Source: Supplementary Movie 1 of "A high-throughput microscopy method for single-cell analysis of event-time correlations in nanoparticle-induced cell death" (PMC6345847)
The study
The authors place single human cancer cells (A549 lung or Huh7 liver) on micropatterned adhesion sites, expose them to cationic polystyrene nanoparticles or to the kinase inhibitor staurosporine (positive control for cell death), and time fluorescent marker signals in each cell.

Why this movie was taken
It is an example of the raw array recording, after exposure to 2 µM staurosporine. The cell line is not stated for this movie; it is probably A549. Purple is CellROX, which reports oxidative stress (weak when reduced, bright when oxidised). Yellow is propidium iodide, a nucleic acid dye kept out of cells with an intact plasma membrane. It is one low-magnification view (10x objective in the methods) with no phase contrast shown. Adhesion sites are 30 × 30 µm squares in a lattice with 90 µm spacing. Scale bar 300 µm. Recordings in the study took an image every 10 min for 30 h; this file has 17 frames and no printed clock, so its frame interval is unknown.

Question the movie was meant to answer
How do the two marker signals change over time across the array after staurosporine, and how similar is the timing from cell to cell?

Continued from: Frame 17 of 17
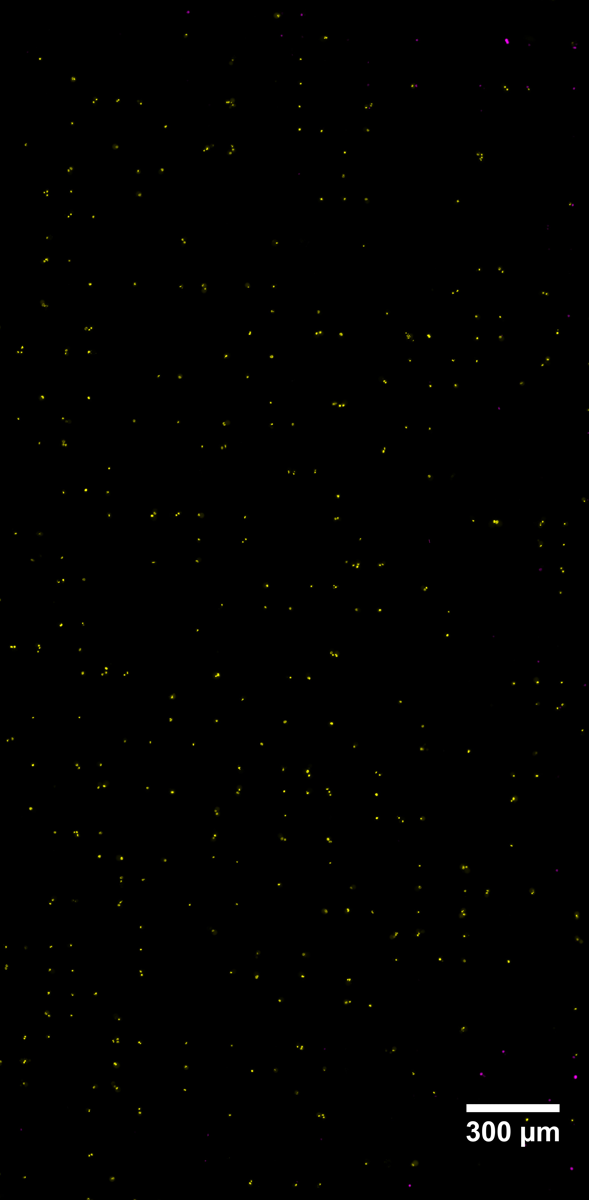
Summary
Single cancer cells on separate adhesion sites went through two stages after staurosporine. The drug blocks many survival kinases and, in many cell types, triggers mitochondrial apoptosis; in HeLa cells it depletes glutathione and raises oxidants as caspase-3 is activated [PMC7485172]. Damaged mitochondria probably supplied the oxidants here. At frame 1 nearly all cells had little oxidised CellROX and excluded propidium iodide. By frame 3 hundreds of cells were oxidising, and the signal deepened through about frame 5. From frame 7 it drained away, by lower oxidant production, dye loss, bleaching or detachment. Plasma membranes held much longer. The first new propidium iodide signals were faint at frame 4 and clear at three sites at frame 5, then appeared at about 20 sites (frame 7), nearly 80 (frame 10), 200 (frame 14), 285 (frame 16) and 325 (frame 17), still rising. Late rupture fits apoptotic cells that no phagocyte clears [PMC8720079]. The frame interval is unknown; if 17 frames span the full 30 h, each step is nearly 2 h.

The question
The movie answers this partly. CellROX rises first, within a fairly shared window (nine in ten onsets by frame 4), then falls at very different times: many cells are dark by frame 8, while a few still glow at frame 17. Propidium iodide follows, spread from frame 5 to the end, so membrane failure is much less synchronous than oxidative onset. Frames 5, 8, 14 and 17 show the handover. Where a site showed both signals, CellROX came first almost without exception, but about one leaker in eight never showed clear CellROX. Over a third of sites had not leaked by the end. Adjacent sites leak no closer in time than chance, which favours individual clocks, with a delay at the upper and lower margins. Unknown frame interval, coarse sampling, no phase contrast, shared sites and unfinished deaths limit delays to counts of frames. Without an untreated control, neither staurosporine dependence nor causality is shown.

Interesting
1. Many cells lose oxidised CellROX several frames before propidium iodide enters: the median gap is about 6 frames, and at least 3 in four of every five sites that show both. This dark interval could be a stage in which dying cells stop making oxidants or export the dye while membranes hold. The gap is well supported, its cause uncertain. Bleaching is not inevitable, since four nanoparticle-treated cells in the companion movie keep CellROX signal for 30 h, though light doses may differ. Mitochondrial potential and caspase reporters, export inhibitors and a bleaching control would test it.

2. Cells near the right, upper and lower margins keep CellROX about two frames longest, even compared with equally bright interior cells. At the upper and lower margins fewer sites leak by the end (about 43% against 70%). Propidium iodide spots are nearly as bright there, so poor detection is an unlikely cause. Local drug access or medium could set the pace. So could light dose: straight edges in the early background suggest the view is stitched from several fields. I am confident of the pattern, not its cause. Rotating the chamber, mixing the medium and varying exposure would separate these.

3. Propidium iodide often starts as haze, then becomes one or two compact spots, perhaps as condensed chromatin stays bright while other nucleic acid disperses. The pairs are less likely to be fragmented nuclei than they look: about four in five sites with paired propidium iodide spots already held two CellROX bodies early on, against just over a quarter of sites with a single spot. Two cells sharing a site is therefore the simpler reading for most. Phase contrast and a histone label at higher magnification, with and without caspase inhibition, would test it.

